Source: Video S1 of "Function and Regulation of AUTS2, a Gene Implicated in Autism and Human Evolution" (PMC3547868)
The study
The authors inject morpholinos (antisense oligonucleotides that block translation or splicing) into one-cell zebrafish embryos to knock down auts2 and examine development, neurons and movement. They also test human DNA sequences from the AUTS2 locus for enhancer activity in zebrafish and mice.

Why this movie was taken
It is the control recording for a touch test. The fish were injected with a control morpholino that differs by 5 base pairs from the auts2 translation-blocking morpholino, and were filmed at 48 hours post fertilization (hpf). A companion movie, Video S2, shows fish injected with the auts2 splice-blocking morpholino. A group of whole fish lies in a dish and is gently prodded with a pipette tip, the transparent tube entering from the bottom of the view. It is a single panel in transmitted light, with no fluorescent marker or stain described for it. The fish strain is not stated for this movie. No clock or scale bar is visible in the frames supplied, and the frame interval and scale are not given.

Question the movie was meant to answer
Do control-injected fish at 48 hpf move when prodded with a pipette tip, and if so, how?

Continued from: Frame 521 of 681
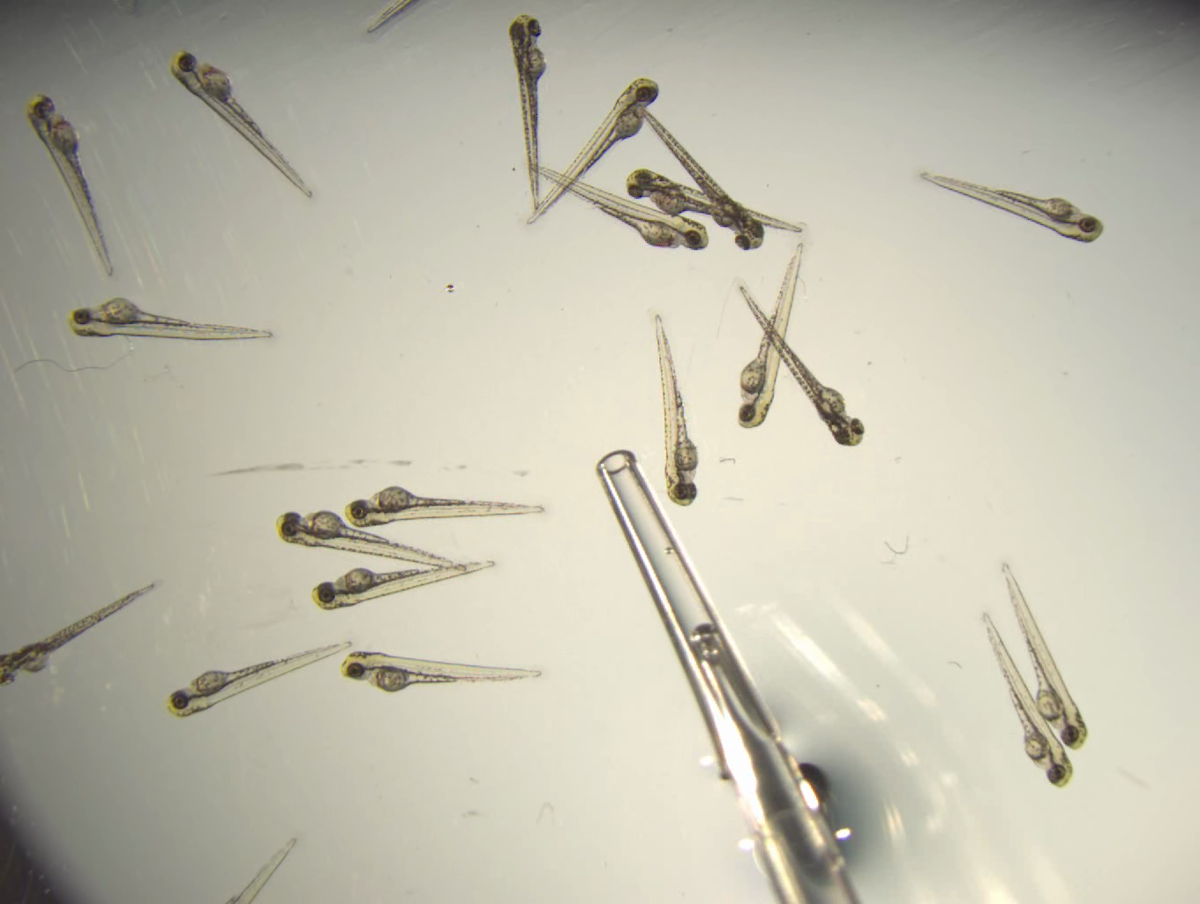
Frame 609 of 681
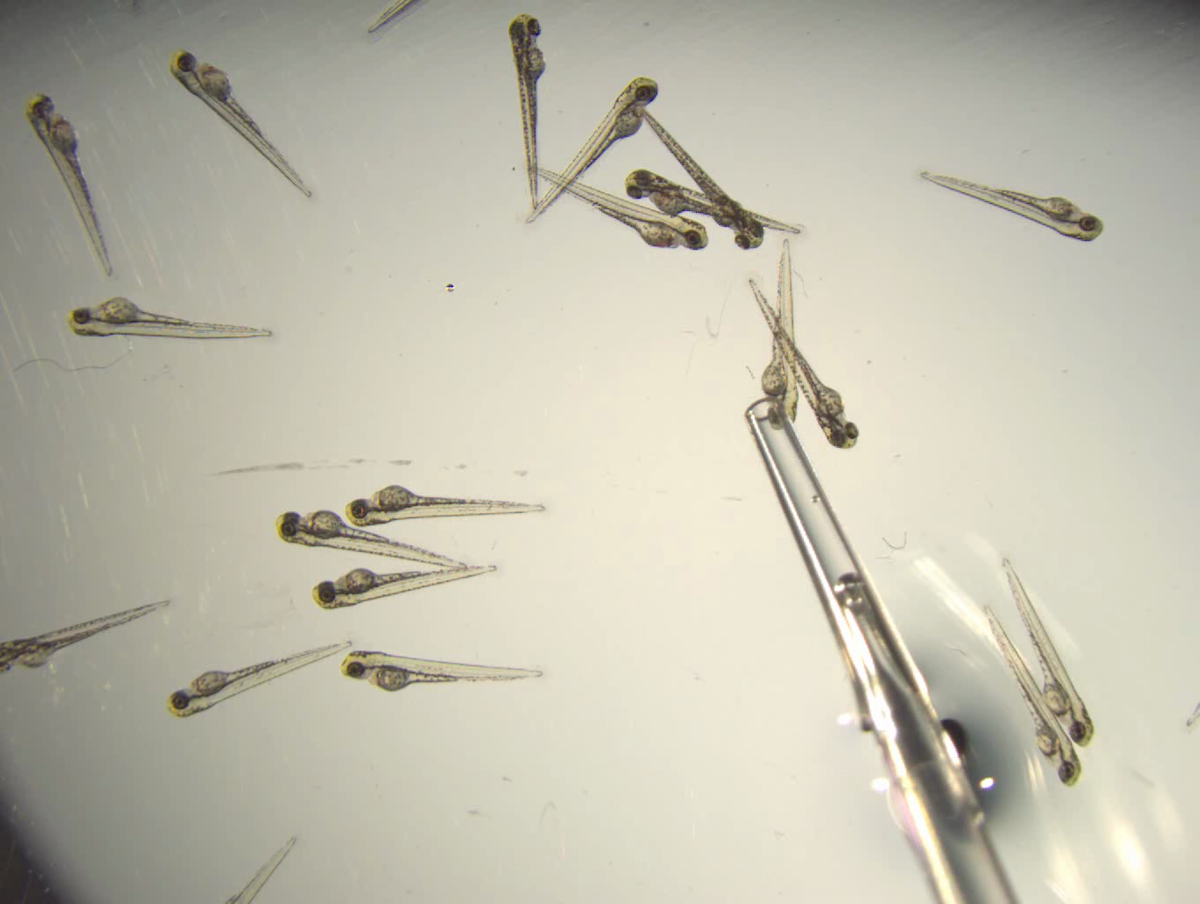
The partner that earlier tolerated the tip over its head and yolk now escapes, the fourth clear single-fish response to prodding, so its previous silence reflected too weak a stimulus rather than a missing circuit. It again stays straight beneath the tip for a while, and the tube's shadow at the water surface shrinks before the escape, so a firmer press probably excited its trigeminal endings or those over the yolk. It is first seen swimming about one body length away, head blurred and body in a single curve that opens toward the side it is turning to, with about 30 degrees of turn so far. One image later it is more than two and a half body lengths away, S-curved and turned by about 100 degrees. The turn therefore builds up while the fish is already travelling. The very first bend falls between images, so Mauthner involvement remains a guess. Only its tail tip then stays in view, nearly still, so this bout has probably ended.

It passes close to two resting fish, which stay straight. The next target pivots without bending, probably carried by stirred water, and the tip now covers its head without visible response so far.

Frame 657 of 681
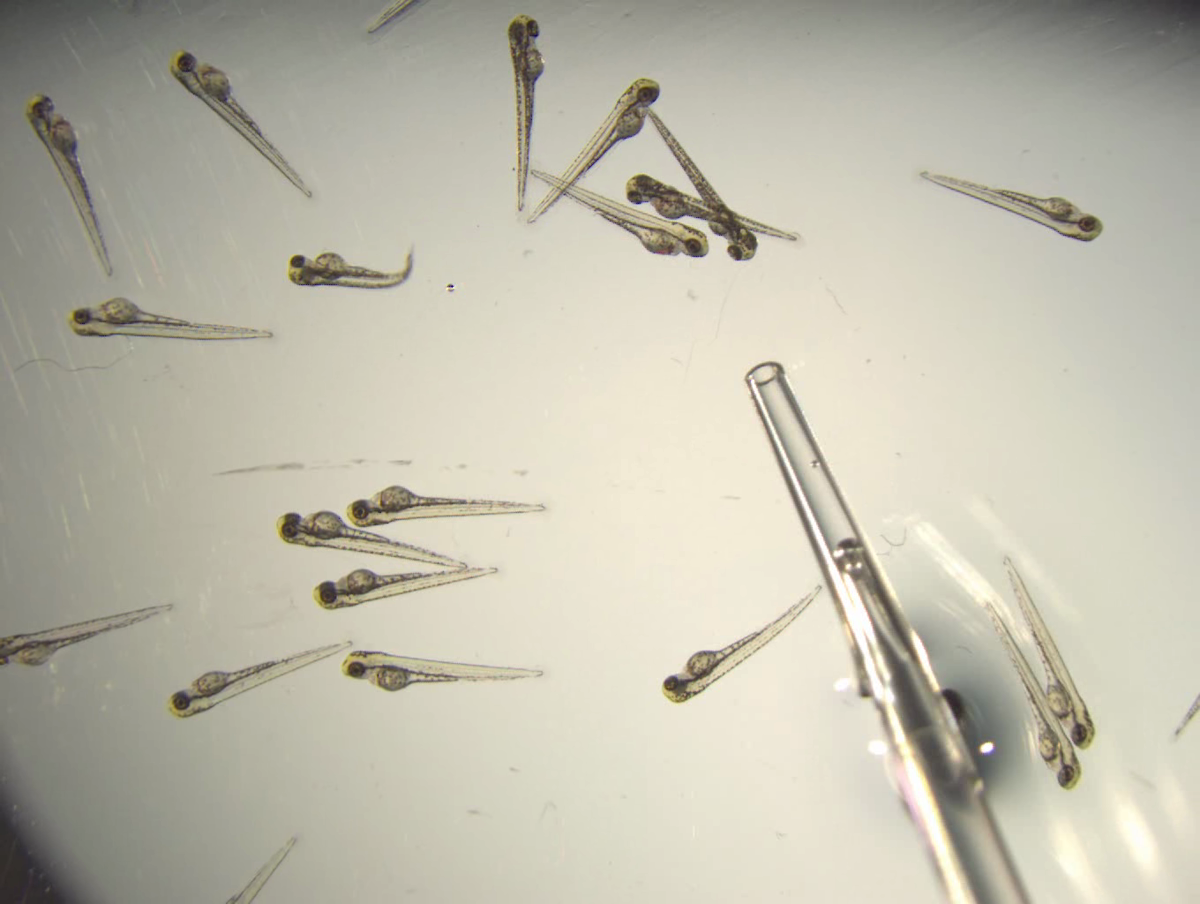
The two fish at the tip now escape almost together, adding a fifth and probably a sixth response to prodding. Both stay straight while the tip slides from one fish's head onto its partner. Then, in the same image, both are swimming, one past the upper group with its tail bent, the other beneath the tube with its tail in a strong arc. The tube's shadow at the water surface is smaller by then, so a firmer press again probably excited head or trunk endings. The tip lay over or beside both fish, so it may have pressed each, or the first may have struck its partner as it fled.

Which of the two became the upper swimmer was not captured; either way it has turned by roughly 90 to 120 degrees from its resting heading and travelled about two and a half body lengths or more. Its tail, bent first toward one flank, now curls toward the other, so its flanks are being driven by turns and the bout may be unfinished. The other straightens about one and a half body lengths away, probably ending its bout. The upper group, including the fish brushed by the swimmer, only shifts slightly: local contact again fails to spread the escape.

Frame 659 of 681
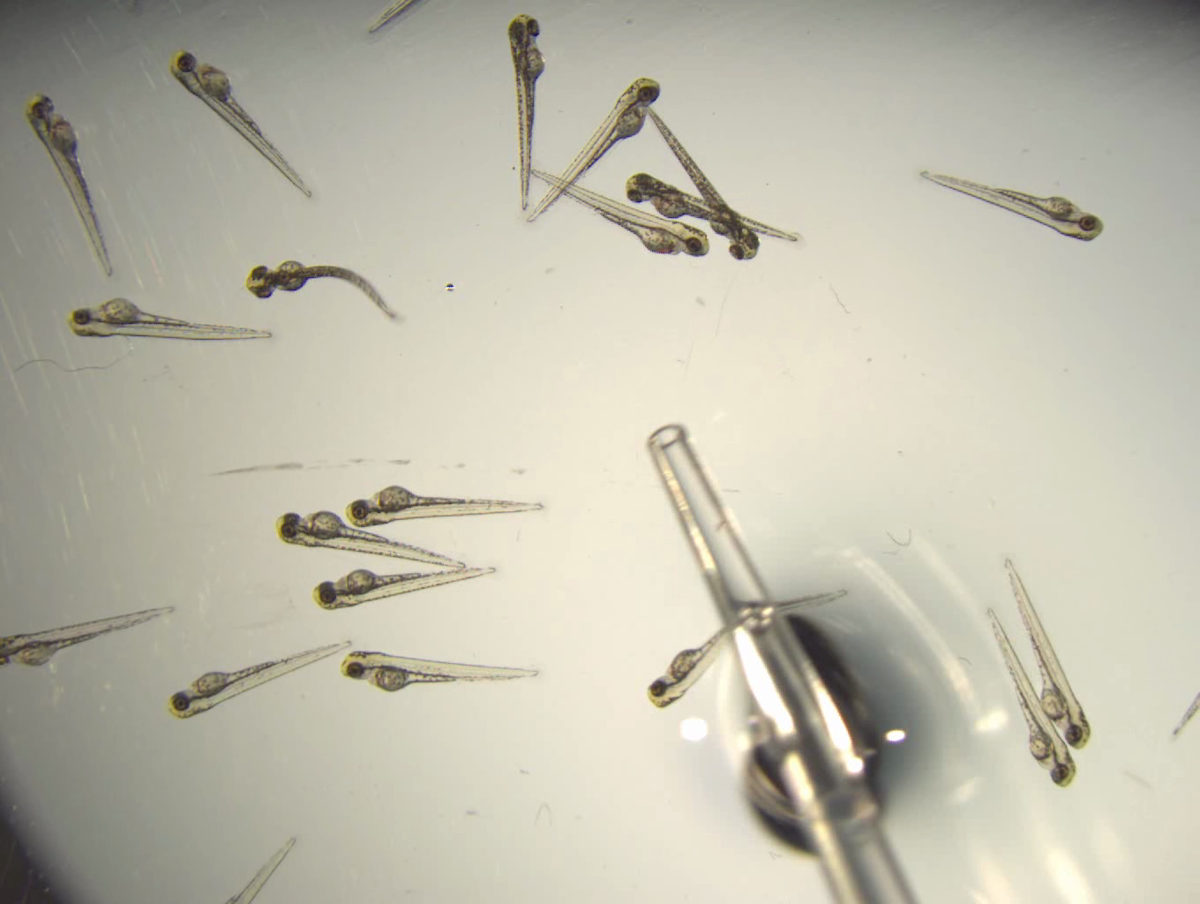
The upper escaper's swimming circuit is still active, as suspected: its tail was curled toward one flank and now arcs toward the other as the fish advances headfirst by a small fraction of a body length. This reversal fits spinal drive passing from one flank to the other, with crossed inhibition probably silencing the side that has just contracted. The fish also turns from a flank view toward a view of its back, with the yolk now nearer the midline, so swimming is probably helping to right it, as in earlier swimmers.

Its partner in the double escape remains at rest while the tube sweeps over its tail. The body shifts only slightly; the tail seems kinked and the fish looks longer, probably because the water surface curving around the tube refracts the view, so this is not good evidence of contraction. The other fish stay straight, so the continuing bout recruits no neighbours.

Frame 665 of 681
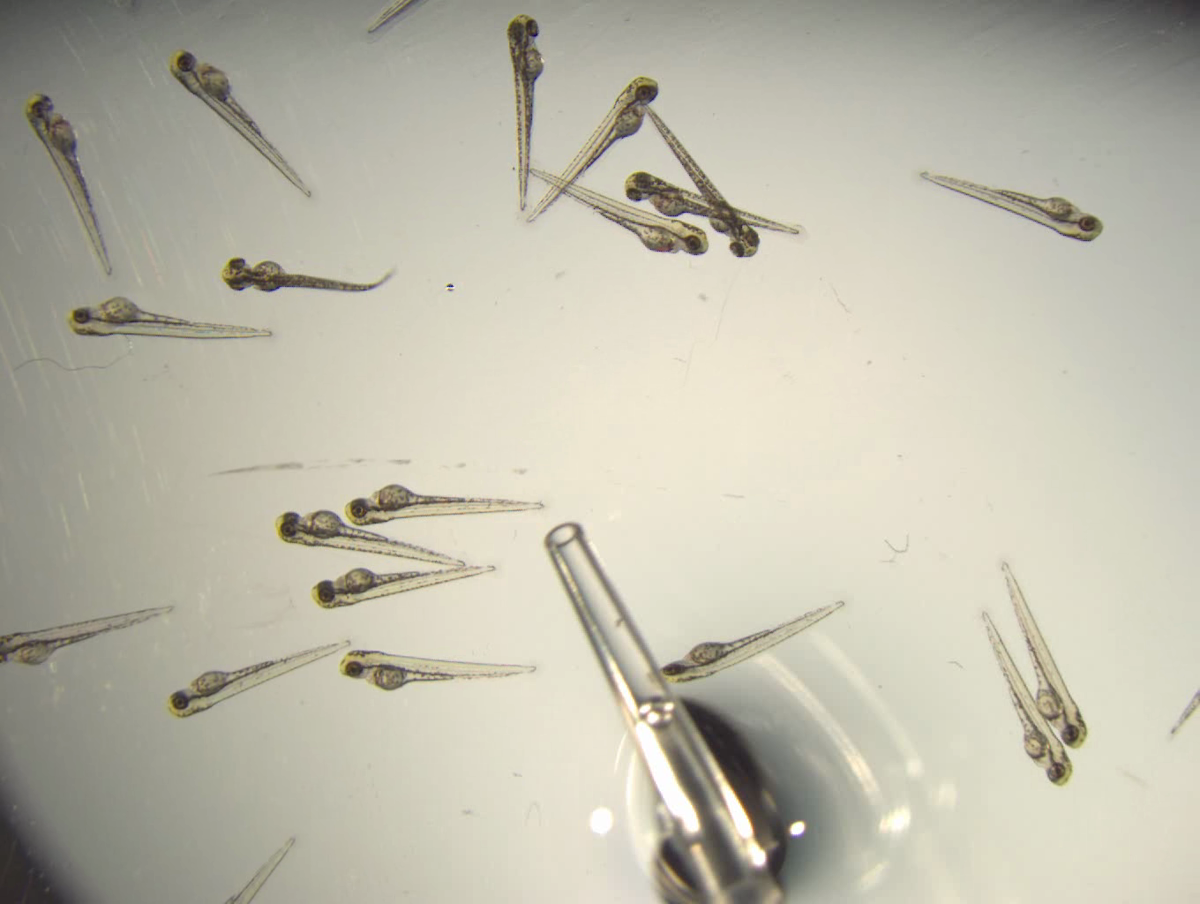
The upper escaper is still swimming, with its bend now on the opposite flank again. Its tail had arced broadly to one side; now the trunk is nearly straight and only the tail tip curls the other way, while the head has advanced by about a tenth to a fifth of a body length. A bend confined to the tip fits a contraction wave leaving the tail, though water drag on a flexible tip could add to it. The smaller curve may mean the bout is fading, but one posture within a beat cannot show that.

The tube slides along its partner, uncovering the tail and trunk and reaching the edge of the head. The fish is straight and its apparent extra length is gone, which confirms that refraction, not muscle, made the kink. Neither this sweep nor the tip's arrival just short of the next group's tails recruits another swim circuit: those fish stay straight, and a nearby pair only drifts slightly, probably in stirred water.

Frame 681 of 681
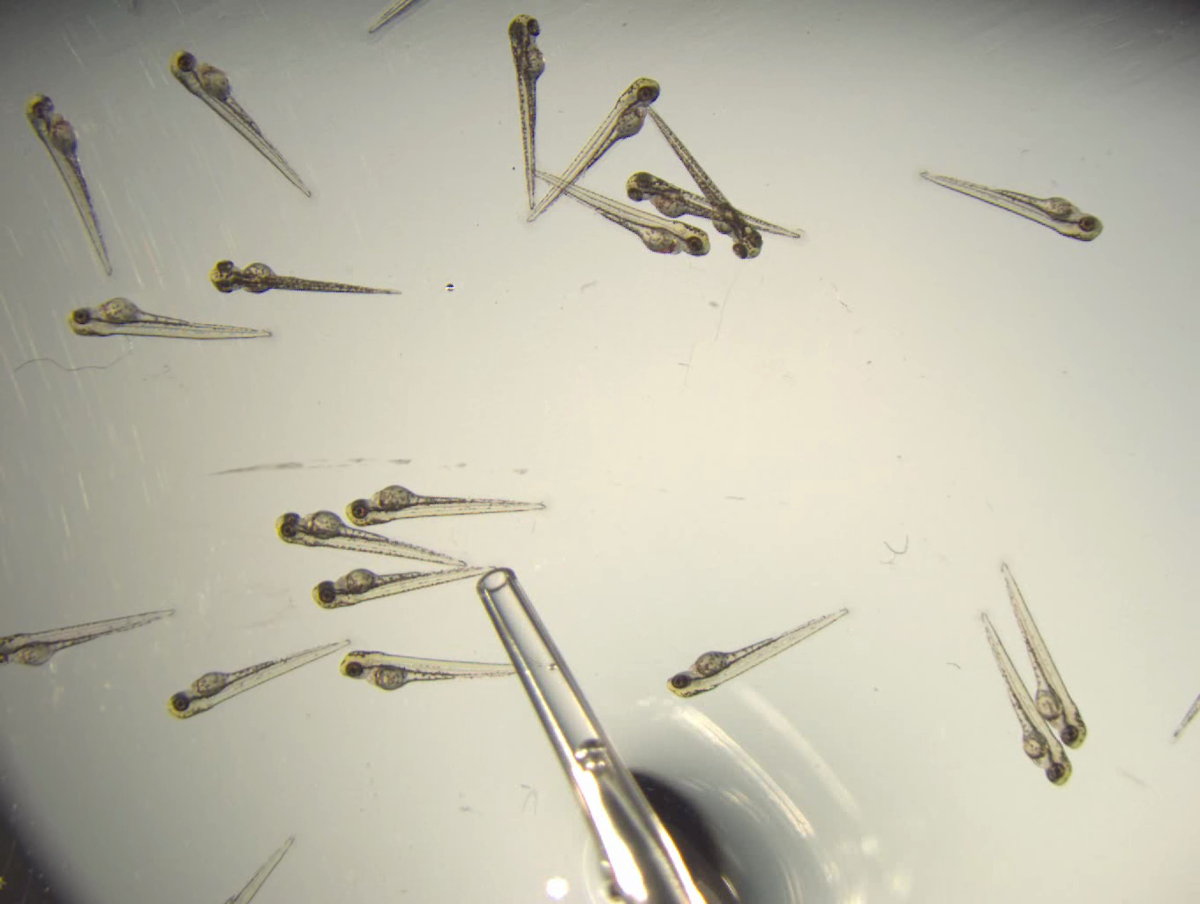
The upper escaper's bout is probably ending: its curled tail tip uncurls and the body comes to lie straight and sharp, while the head advances by less than a tenth of a body length. This supports the earlier idea that the smaller bend marked a fading bout, though the recording stops too soon to exclude another beat. Its partner, now fully uncovered by the tube, stays straight and shifts only slightly, probably with the water.

The tip has reached the tail end of one fish in the next group and the shaft crosses the tail of another, but both stay straight. Earlier escapes followed a period of silent overlap, so these circuits may not yet have received an adequate touch.

Overall, these control-injected fish respond to prodding with bouts of alternating tail bends that carry them away and then stop. Touch sensing, spinal rhythm and muscle therefore all work after mismatch morpholino injection, although uncertain contact prevents a measure of sensitivity.

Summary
By two days, zebrafish have a complete touch-to-swim circuit. In other work, trigeminal and Rohon-Beard endings excite hindbrain and spinal neurons, which contract the two flanks by turns. Times are frame numbers, because the frame interval is unknown; most frames repeat, about one new image in eight, so tail beats cannot be timed.

At frame 1 nearly all fish rest in a loose cluster. A fish at the tip flees by 49; by 59 half the cluster is swimming while the other half still rests, and by 65 that half too is dispersing with C- and S-shaped bends, although most fish were never touched. By 139 most bouts have stopped one by one, as if each spinal rhythm runs down on its own. One fish starts a new bout without visible contact, from 153.

Later prods give local escapes, first seen at frames 273, 401, 497 and 569, with two more almost together at 633. Each follows a period of silent overlap, so a firmer press probably crossed the sensory threshold. By frame 681 every fish in view rests.

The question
Yes: control-injected fish move when prodded. They swim headfirst for one to more than two body lengths, bending the tail to alternate sides, and several then visibly stop. Heading changes by only about 10 to 20 degrees in the first two single-fish escapes, and by about 90 to 160 degrees in later ones.

The movie answers clearly that they respond and how they swim. Frames 273–283, 401–433, 497–507, 569–579 and 633–665 show single-fish or paired escapes, and 417–433 and 649–665 show tail bends reversing. It answers only partly how reliably they respond: contact is uncertain, some fish leave the view, and many were never clearly prodded. The initial escape bend was not resolved in the later escapes. This movie alone cannot show any effect of auts2 knockdown.

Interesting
Fish stay still under the tip, then escape. This could reflect a force threshold in skin sensory neurons, or a tip that first lay above the skin. The tube's shadow at the water surface is small at these escapes, but also during silent stretches (315–369), so it cannot prove a press. The delay is clear; its cause is uncertain. A calibrated probe filmed from the side at high speed would separate these.

The first escape spread stepwise through the cluster, but later ones passed resting neighbours without recruiting them. Lower crowding, weaker collisions or reduced responsiveness after swimming could explain this. The contrast is clear, but it rests on one spread. Varying fish density and the rest interval, with equal prods, would test it.

Some fish lying on their sides show their backs during swimming, and the last escaper still does at rest (frame 681). Swimming may aid righting through vestibular control or simply by hydrodynamics. I am fairly sure of the posture change, not the mechanism. Filming from the side fish that lack utricular otoliths could test it.

